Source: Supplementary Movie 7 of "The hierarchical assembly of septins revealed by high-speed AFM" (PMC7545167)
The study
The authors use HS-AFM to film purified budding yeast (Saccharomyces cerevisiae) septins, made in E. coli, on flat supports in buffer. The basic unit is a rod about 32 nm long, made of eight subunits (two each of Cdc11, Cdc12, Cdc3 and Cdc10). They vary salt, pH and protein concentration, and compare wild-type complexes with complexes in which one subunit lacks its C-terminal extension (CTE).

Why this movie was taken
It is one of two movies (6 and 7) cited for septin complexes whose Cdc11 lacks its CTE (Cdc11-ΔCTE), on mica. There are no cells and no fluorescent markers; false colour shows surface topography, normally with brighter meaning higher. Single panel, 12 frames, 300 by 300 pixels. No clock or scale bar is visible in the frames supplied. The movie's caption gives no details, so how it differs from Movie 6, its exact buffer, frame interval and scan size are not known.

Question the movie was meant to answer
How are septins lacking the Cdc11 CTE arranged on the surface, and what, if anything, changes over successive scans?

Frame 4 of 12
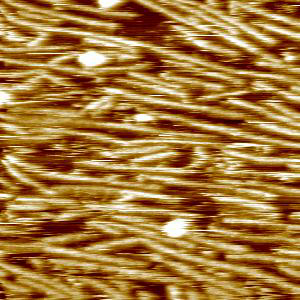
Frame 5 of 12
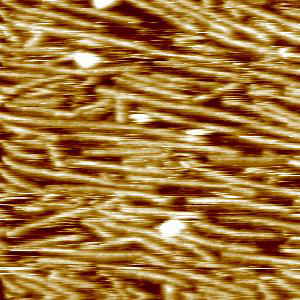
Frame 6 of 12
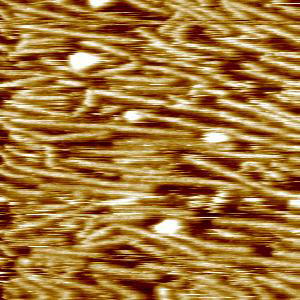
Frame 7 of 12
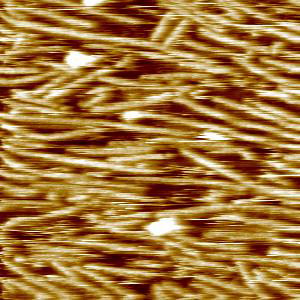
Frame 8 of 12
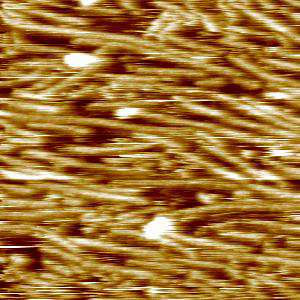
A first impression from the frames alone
Short crosswise pieces look similar in length and may be single rods or short oligomers. Seen: the upright segments of frames 5 and 6 and the two crosswise segments of frame 7 are much shorter than the aligned filaments, blunt at both ends and, by eye, similar in length. Established: the building block is a rod about 32 nm long. Inference: if their length is one rod or a small multiple of it, filaments exchange or break at the Cdc11-Cdc11 joint and the released units rebind in any direction where there is open mica. Random tip breakage at other interfaces should give a less regular length distribution. No scale bar is available, so this is a hypothesis about a ratio, not a measurement.

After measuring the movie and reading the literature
Crosswise septin pieces: lengths cannot be settled
Short septin pieces do lie across the filament carpet in both movies of this mutant, but their visible lengths range from 15 to 39 pixels, change for the same piece between frames, and carry no scale, so the movies cannot show whether they are single 32-nm rods.

Yeast septin rods join end to end, through Cdc11, into filaments. Movie 7 shows a carpet of filaments whose Cdc11 lacks its C-terminal tail. The first reader saw short pieces lying across it, thought them alike in length, and proposed single rods or short oligomers released at the Cdc11 joint.

The tests that could decide this cannot be run here. No scan size was found, the 32-nm repeat could not be recovered along filaments, and no opened movie is a matched wild type.

The pieces are real: they stand clear of their flanks at 3 of 3 named places. They also occur in Movie 6, the same mutant, where a filter that misses some pieces marks one in frames 1-7 together and four to nine in each later frame. That rise is a step that coincides with falling frame-to-frame correlation, so an imaging change may contribute.

Their length is unsettled. The six named pieces measure 15 to 33 px by hand and 26 to 43 px from dip to dip. Thirteen Movie 7 values, probably eleven separate pieces, run from 15 to 39 px. Some repeats of one piece agree within a few per cent, but others do not: 32.8 then 21.9 px, if the same piece. Spread between pieces is therefore not shown to exceed changes in what is visible. No repeating unit was found (p=0.51 and 0.76), with too few pieces to exclude one. In spacings, pieces are 2.0 long in Movie 7 and 3.8 in Movie 6, which packing or hidden ends could explain. Implanted 27-px bars read 34 px when their ends touch neighbours. A rough spacing from Fig. 1c would put a rod near 42 px: longer than every hand length, but near several half-height and dip-to-dip lengths.

The source paper already says these filaments are fragile, dissociate during scanning, and become shorter, and infers weaker rod association. It does not describe the crosswise pieces in the passages read. A solution FRET study found that the tail contributes little to Cdc11-Cdc11 binding and that octamers are stable.

My reading, an inference, is that scanning loosens a fragile layer and pieces with hidden ends lodge in gaps. The tip's role, the breakage site and any rebinding are untested. Two tracked pieces turn toward the carpet direction over a few frames, but one looks more upright again at the end. Single rods remain possible and unshown.

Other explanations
1. Single rods or small multiples freed at Cdc11-Cdc11 and rebound (about 25%). For: the rod is the stable unit; the authors infer weaker rod-rod association; if a WT spacing read by eye from Fig. 1c (about 10 nm) applied, a rod would be about 42 px in m7, near several half-height lengths (40.5, 41.8, 43.5, 48.0) and dip-to-dip lengths (39.5, 42.0, 42.8). Against: 7 of the 11 both-end half-height lengths are 17.5-32.8 px; no unit found; piece/spacing ratio differs between movies (2.0 versus 3.8, p=0.0002), although packing, detection and hidden ends could cause that. Release and rebinding never followed.
2. Sub-rod fragments (about 8%). For: on that rough scale a median 26 px is about 20 nm. Against: the scale is a guess and ends are hidden; the authors rarely saw sub-rod objects with salt; octamers are stable in a FRET study.
3. Imaging artefact such as streaks or double tip (under 5%). Against: several angles, two movies, successive frames.

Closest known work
PMC7545167 (source, opened): nearest; same movies, scan-induced dissociation and weaker rod association already stated. Left as new: only a description of crosswise pieces and the finding that their lengths cannot be resolved here.
PMC4653696 (opened at search passages): FRET in solution on the same joint; CTE makes no major contribution to Cdc11-Cdc11 interaction, octamers do not intermix subunits. Differs: no surface, no tip.
PMC8099429 (not opened, abstract): AFM of fly septins on membranes; no fragment lengths in the abstract.
PMC3765318, PMC8928218 (not opened, search openings): rod purification and biochemistry.
The searches did not return the primary annealing papers.

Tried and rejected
Axial periodicity as ruler: autocorrelation hinted at about 50 px (m7) and 16.5 px (m6), but a spectrum against paths laid on another frame had no peak at either. Half-height length runs into neighbours. The automatic detector missed both upright f5 pieces in m7, so its m7 counts are not used; the same limit means m6 counts may also miss pieces. Ends were hand-placed by one unblinded observer. My first claim that between-piece spread exceeds measurement scatter is withdrawn: it left out the f10 value and probable repeats. Movies 4 and 5 not used for scale.

